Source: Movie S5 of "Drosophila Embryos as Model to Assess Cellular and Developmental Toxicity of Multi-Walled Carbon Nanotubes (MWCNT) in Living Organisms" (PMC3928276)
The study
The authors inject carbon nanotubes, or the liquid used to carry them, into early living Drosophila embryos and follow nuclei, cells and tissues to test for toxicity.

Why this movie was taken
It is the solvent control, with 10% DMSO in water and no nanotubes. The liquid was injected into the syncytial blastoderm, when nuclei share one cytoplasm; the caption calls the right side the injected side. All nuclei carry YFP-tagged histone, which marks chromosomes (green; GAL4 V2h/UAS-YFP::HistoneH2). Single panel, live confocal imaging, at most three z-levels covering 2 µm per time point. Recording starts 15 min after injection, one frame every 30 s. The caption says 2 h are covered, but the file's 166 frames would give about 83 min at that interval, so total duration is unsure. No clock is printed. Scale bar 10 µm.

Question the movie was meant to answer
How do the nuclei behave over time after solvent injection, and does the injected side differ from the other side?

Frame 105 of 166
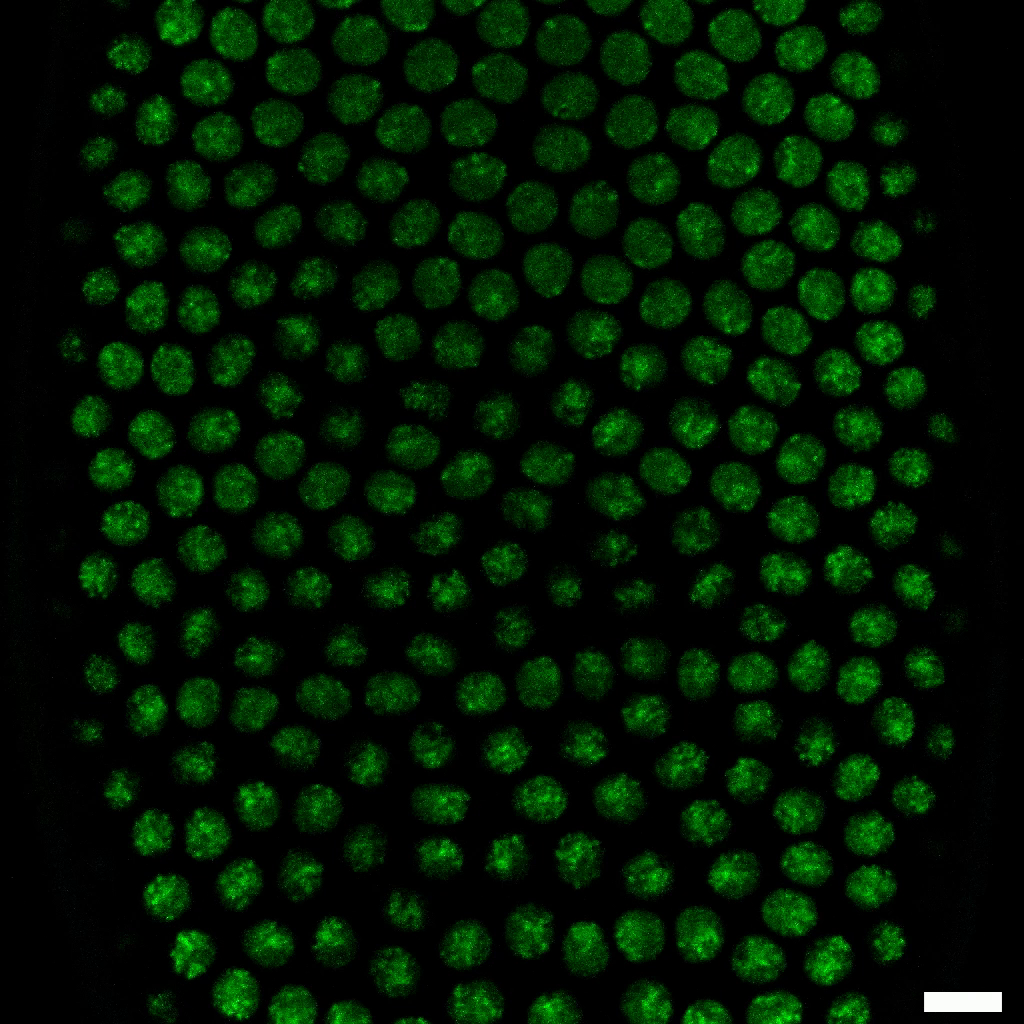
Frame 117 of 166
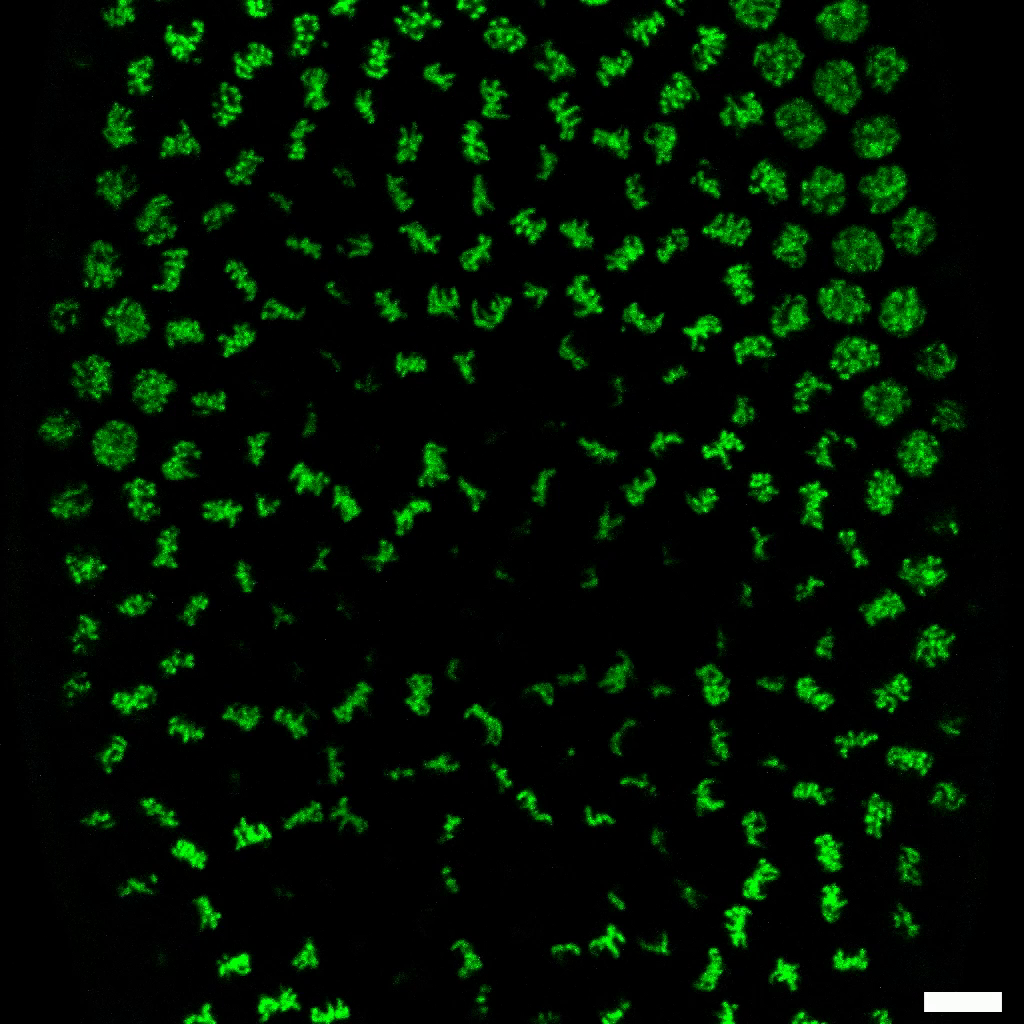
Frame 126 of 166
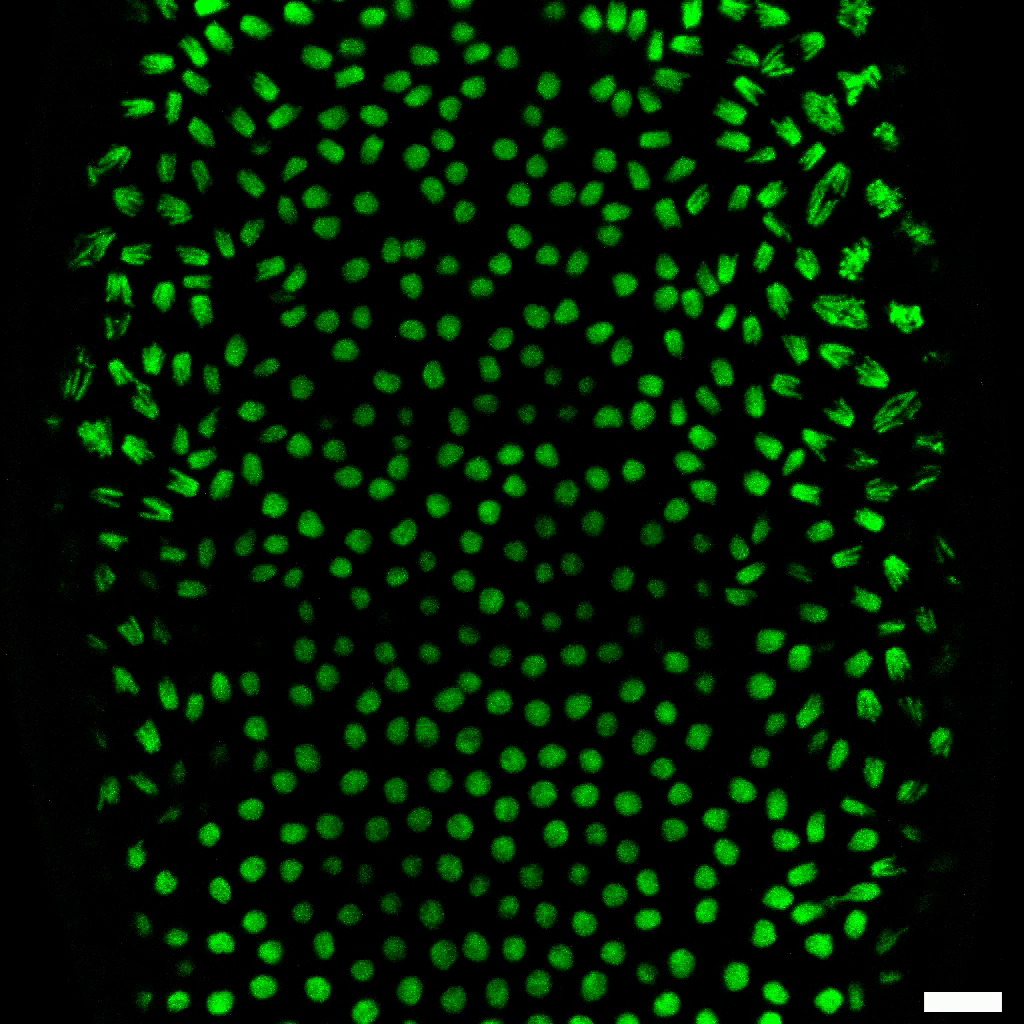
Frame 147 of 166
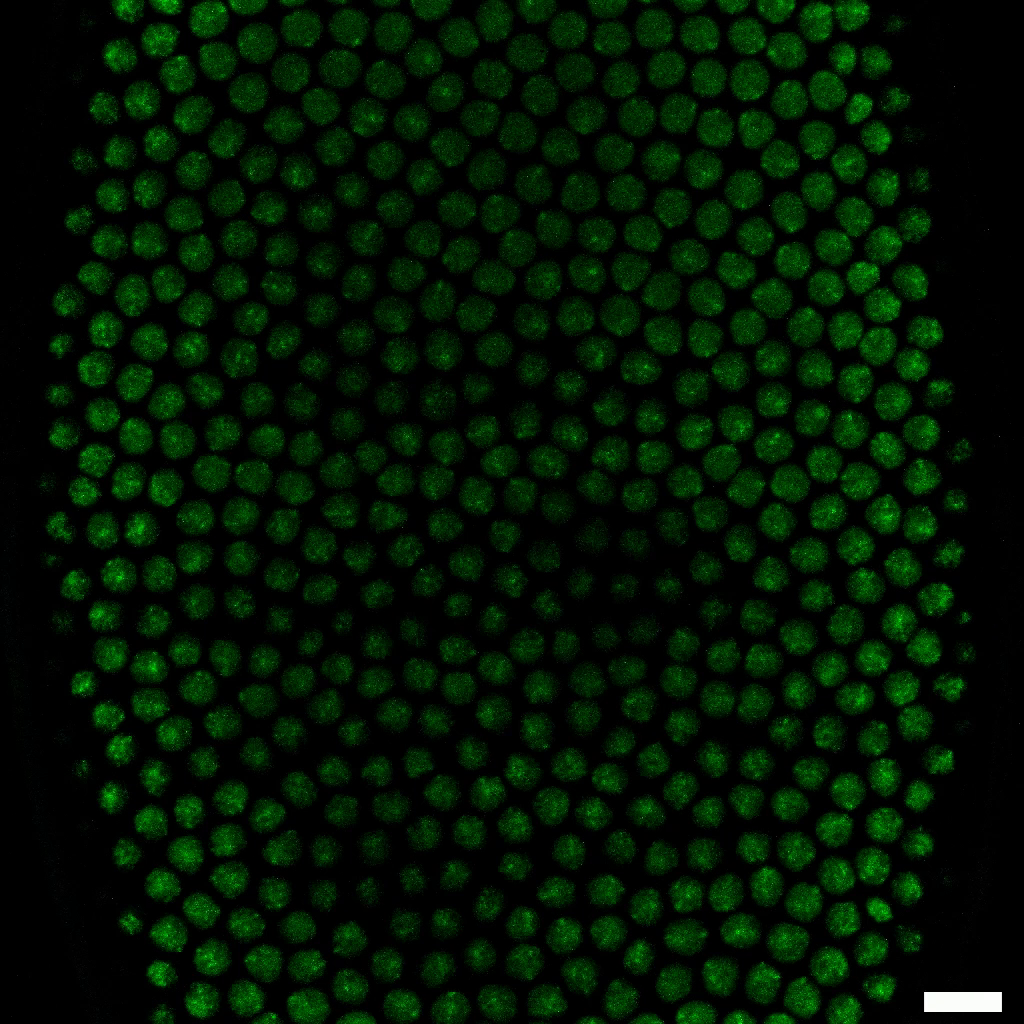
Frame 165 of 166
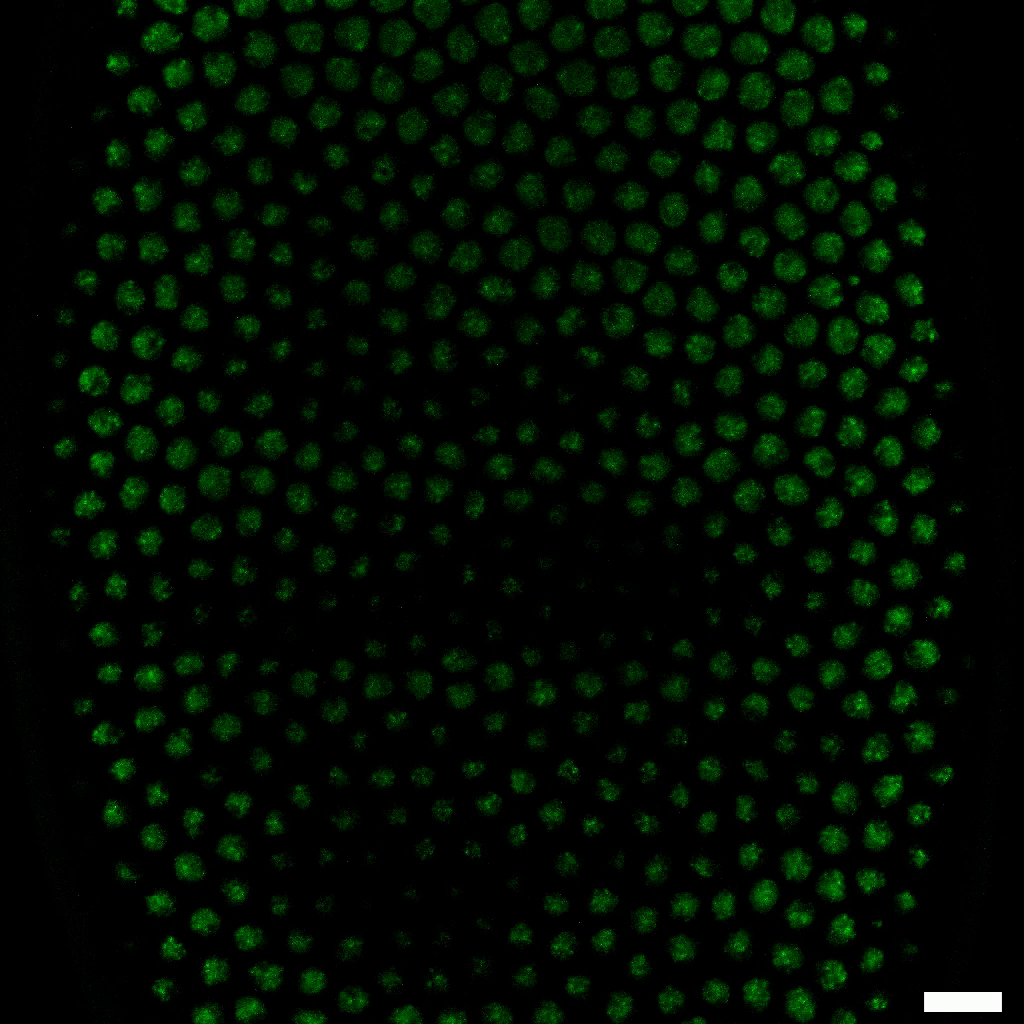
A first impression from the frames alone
Daughters that segregate badly in the last mitosis shrink to bright dots about 10-20 min later. Seen: some injected-side daughters keep chromatin strands or a tail after the last mitosis (clear bridge in frame 127). They stay small and bright through frame 147, and four nuclei near that margin shrink to 1-2 µm dots or vanish by frame 165. Three of the four trace to strand or tail daughters, and the sister of one looks normal. Known: damaged or badly segregated blastoderm nuclei are removed from the cortex. Unusual here: they seem to compact slowly while still in the imaged layer, and only one of two bridged sisters is lost. Inference: asymmetric breakage of a bridge may decide which sister is eliminated, and compaction may come before inward dropping. Four cases in one embryo are only suggestive.

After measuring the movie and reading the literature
Nuclei born of faulty divisions shrink and vanish
In three injected fly embryos, 7 of 11 followed nuclei that had been joined in pairs by a chromatin thread after their last shared division shrank and vanished from the imaged surface layer, sometimes both of a pair, which fits an already known way of discarding badly divided nuclei.

Before a fly embryo forms cells, its surface nuclei divide together, and nuclei that divide badly are dropped into the yolk. The first reader proposed that, in this solvent-injected embryo, daughters tied by chromatin after the last shared division shrink to bright dots, and that only one of two bridged sisters is lost. The decisive tests (full depth, damage markers, uninjected embryos, loss rates of bridged against clean daughters) could not be done here; an automatic tail count failed.

The dots are real. Tracking about 511 nuclei without the reader's positions flagged the same four interior losses. Three of the four follow back to a tail or bridge. These three shrink from 80-90% of their neighbours' area to under a quarter by frame 162. Other nuclei cut equally small are dim (median 0.84 of neighbours), while the three reach 1.4-2.1. Against this, margin nuclei are bright to begin with, the fourth dot brightens little, and total signal in the layer falls. Condensing and sinking cannot be ordered.

The losses recur in both nanotube-injected movies opened. In S7 a thread joins two daughters at frames 84-89; one is gone by frame 114, the other by 117, though the second hardly brightens. In S6 a bridged pair also loses both, about 12 frames apart, among seven interior losses, five right and two left.

Across the three embryos I followed 11 daughters of six bridged pairs: seven were lost, one was shrinking at the end and three stayed. Only two of five fully followed pairs lost just one sister, so the idea that a broken bridge selects one sister is not supported. These pairs were partly chosen through their losses and are not a rate. The third S5 sister is small and bright by frame 162, either an early loss or an effect of the curved margin. Nor is bridge and loss a strict match: one S5 nucleus and two S6 nuclei vanished with no thread seen, and one daughter of the longest S6 bridge appears to survive.

The source paper names fallout as the fate of badly separated nuclei and says it did not rise with nanotubes, without showing data; Figure 2 shows normal mitoses. A 2026 study tracked losses in the same interphase, tracing lost sister pairs to segregation faults and also reporting single losses, at normal temperature too. Bridges with fallout are described in mof mutants. The finding is genuine but ordinary. What remains open, in a handful of nuclei, is whether condensation precedes the drop.

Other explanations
Each is judged separately; they can overlap.
1. Intact nuclei cut at their tips by curvature or focus drift (about 10% for A-C; open for D, for A's sister and for the dim right S7 daughter). For: all signal is from a thin layer, frame 165 shifts focus, margin nuclei are brighter anyway. Against: equally small normal nuclei are dim (0.84 median) while A-C reach 1.4-2.1.
2. Injection or solvent damage as a contributor (about 15%, untested). For: all 4 S5 losses are on the caption's injected side. Against: S6 loses 2 nuclei on the left and S7's pair is near the image middle. No uninjected movie exists.
3. Crowding or poor anchoring at the late-dividing margin without a segregation fault (about 25% as cause of untailed cases). For: S5 losses lie where division is last; a check reports isolated losses after in-plane divisions. Against: 3 of 4 S5 losses and the S7 pair had chromatin threads.
4. Asymmetric bridge breakage deciding which sister dies (under 5%). For: 2 S5 pairs lose one sister only by the end of the movie. Against: both sisters lost in S6 and S7.

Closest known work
Nearest: PMC13197460 (opened; Nat Commun 2026), live Histone-RFP tracking of nuclei lost in interphase 14 at 22-29 °C. Same: lost sister pairs trace to segregation defects with delayed telophase, infrequent but present at normal temperature; isolated losses after in-plane divisions, one daughter expelled and one retained; variable timing. Differs: it resolves depth; a slow bright-dot course inside the surface layer is not described in the passages read. What is left as new is only that course, seen in few nuclei.
PMC3566930 (passages opened): mof mutants show chromatid bridges and fallout, reduced by a chk2 mutation. Differs: fixed mutant embryos, no sister tracking.
PMC5374399 (passages opened): cites mitotic defects leading to elimination of surface nuclei; density falls in mh embryos. Differs: haploid mutant.
PMC2760206 (abstract listing only): hybrid embryos with heterochromatin segregation failure; not read for nuclear fate.
Sullivan et al. 1993 (PMC275719): could not be opened.

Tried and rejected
- Simple size/brightness outlier detection gave many false hits at the curved margin and image edge; tracking with a falling-size rule was needed. Its S6 and S7 lists still hold margin hits; only interior ones were reviewed by eye, so totals for S6 and S7 are not exhaustive.
- An automatic tail detector was swamped by normal anaphase arms and touching nuclei, so no bridged-versus-clean loss rate is given; one S5 candidate (435,592) was two touching nuclei.
- A first script for sisters and the tip-section test returned no output and was rerun.
- S7 looked free of losses because the display saturated; local scaling showed a bridged pair lost.

